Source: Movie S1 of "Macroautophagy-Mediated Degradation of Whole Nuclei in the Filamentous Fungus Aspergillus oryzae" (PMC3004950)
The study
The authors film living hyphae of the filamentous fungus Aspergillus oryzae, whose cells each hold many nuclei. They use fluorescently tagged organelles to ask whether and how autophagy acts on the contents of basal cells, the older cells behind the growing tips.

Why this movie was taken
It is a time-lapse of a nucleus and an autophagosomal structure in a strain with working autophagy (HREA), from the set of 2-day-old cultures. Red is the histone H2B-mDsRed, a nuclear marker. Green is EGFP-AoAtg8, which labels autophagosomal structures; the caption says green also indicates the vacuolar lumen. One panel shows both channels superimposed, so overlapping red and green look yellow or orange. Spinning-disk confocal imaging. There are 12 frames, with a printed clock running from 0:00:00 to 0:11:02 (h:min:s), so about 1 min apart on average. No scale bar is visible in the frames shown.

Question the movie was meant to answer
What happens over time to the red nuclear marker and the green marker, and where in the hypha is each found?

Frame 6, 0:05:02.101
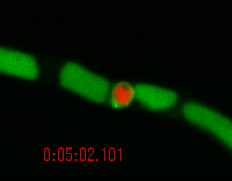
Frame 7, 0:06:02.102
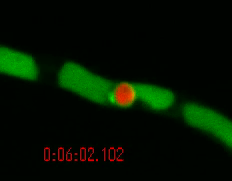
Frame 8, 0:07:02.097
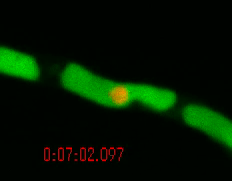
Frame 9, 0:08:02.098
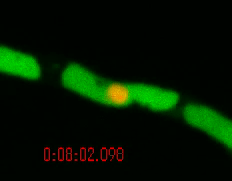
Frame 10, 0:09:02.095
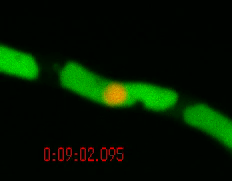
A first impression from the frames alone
A nucleus-sized autophagosome may bridge two vacuoles, so delivery and vacuole merging occur together. In the frames, two vacuoles separated by the enclosed nucleus look like one EGFP-filled body in the same one-minute interval in which the rim and dot disappear. The gaps to the outer vacuoles act as an internal comparison: the one beyond the notched lobe is narrow, yet it stays open throughout. Established knowledge: autophagosome outer membranes and vacuoles use overlapping fusion machinery. Inference: a cargo spanning the tube could dock on both sides and fuse the vacuoles through itself, making autophagy a driver of vacuole enlargement in old hyphae. Independent merging, or an earlier connection out of plane, remains possible.

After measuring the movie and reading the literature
Two vacuoles join as a nucleus enters
In one filmed fungal hypha, two vacuoles on either side of a wrapped nucleus come to look like one within the same minute that the nucleus is delivered into them, but a single film at one frame per minute cannot show whether the nucleus itself joined them.

First, what is missing. The claim that a cargo bridges two vacuoles needs the order of fusion, a test of whether the vacuoles were already connected, and merger rates with and without cargo. None can be had from this film: one delivery, one plane, one frame a minute, no membrane marker.

What is seen is sound, for 1 of 1 delivery event. Old Aspergillus oryzae hyphae are tubes packed with vacuoles. In frames 1-7 a green ring with a dark core separates two of them; in frame 8 the ring is gone and one outline remains. The dimmest point on the path between them rises from 0.51-0.78 to 0.91-0.97, while 0 of 2 cargo-free gaps close; only one of those is narrow enough to be a fair control. The released red histone marker shows a shared lumen later: red/green in frame 12 is 1.05 and 1.04 in the two lobes against 0.21 and 0.16 outside, and both lobes are already raised in frame 11. In frame 8 continuity rests on shape alone.

Several measurements go against, or do not help, a two-sided bridge. One frame before ring loss the right vacuole is pressed fully against the ring (trough 0.93-0.95, earlier 0.47-0.75), the left only partly (0.63-0.88, helped by a bright dot), which favours one side first. The left/right EGFP ratio shows no step (0.87-0.90 before, 0.85-0.87 after), so an out-of-plane connection from the start remains possible, though equal loading would look the same. The red marker names no entry side. Chance coincidence is about one in eleven given one merger.

The source paper drew the change without discussing it: Figure 2B has two arrowheads on the flanking vacuoles to 6 min and one at 7 and 11 min, while the text never mentions merging. Figure 2A follows another nucleus between two vacuoles for 30 min with neither delivery nor merger. Figure 1 shows large vacuoles in hyphae lacking Atg8, so autophagy is not needed for large vacuoles, and I drop the reader's wider claim. The nearest other paper I opened, PMC11335778, finds that losing Ypt7 both blocks delivery of nuclei and leaves vacuoles fragmented: one machinery serves both steps.

Judgement: a real event, already drawn. A causal link of some kind is somewhat more likely than not (0.55); the strict bridge is possible (0.2) and untested.

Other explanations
1) Already connected out of plane, so no merger: about 0.25. FOR: the left/right EGFP ratio is 0.87-0.90 in frames 1-7 and 0.85-0.87 in frames 8-12, with no step; the mixed red shows the same left-right brightness difference (0.85), so the lumens held nearly equal EGFP beforehand. AGAINST: equal loading of neighbours looks the same; the left gap darkened in frames 4-6.
2) Chance coincidence, or vacuole movement and fusion causing delivery rather than the reverse: about 0.17. FOR: the right vacuole spreads before ring loss. AGAINST: given one merger and one delivery, the same interval of 11 by chance is about 1 in 11.
3) Two vacuoles pressed together, membrane unresolved: about 0.03 by frame 12 because red/green is equal in both lobes; still possible in frames 8-9.
4) Display or codec artefact: rejected for the joined outline, accepted for the step near column 128.

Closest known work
Nearest: PMC3004950 (source, opened and read): same event, merger marked only by arrowheads. PMC11335778 (opened, passages read): A. oryzae nucleophagy; ypt7 deletion accumulates nucleus-containing autophagosomes and has highly fragmented vacuoles; wild-type vacuoles are larger under starvation. Same: organism, cargo, and one gene needed for delivery and for unfragmented vacuoles. Differs: fixed cells, no merger at a cargo followed in time, no bridging idea in the passages read. Opened with only narrow term searches: PMC10968809, PMC10511054 (no match), PMC6697732; none showed bridging. Abstract only: PMC4428688 (giant autolysosomes), PMC8837616 (large autolysosomes from fusion of several compartments). What is left as new: the timing, one event, of vacuole joining at a cargo, stated and measured rather than only drawn; the causal bridge is an untested idea.

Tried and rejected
Went against the bridge or gave nothing: (a) left/right EGFP ratio as a mixing test, no step, so prior connection stays open; (b) contact retest with fitted centre, the right contact is complete in frame 7 but the left only partial, which favours one side first and overturned my earlier 'no right trough from frame 4'; (c) red entry side: right slightly higher in frames 9-11, but also in frame 8 and with green-dependent bleed in the outer left vacuole, so no side can be named; (d) bottleneck path runs along the ring before the merger; (e) the left outer gap is too wide to be a fair control; (f) large vacuoles without Atg8; (g) Figure 2A shows no merger, but also no delivery. The green step near column 128 is not a membrane. Literature searches found no report of cargo-driven vacuole merging.

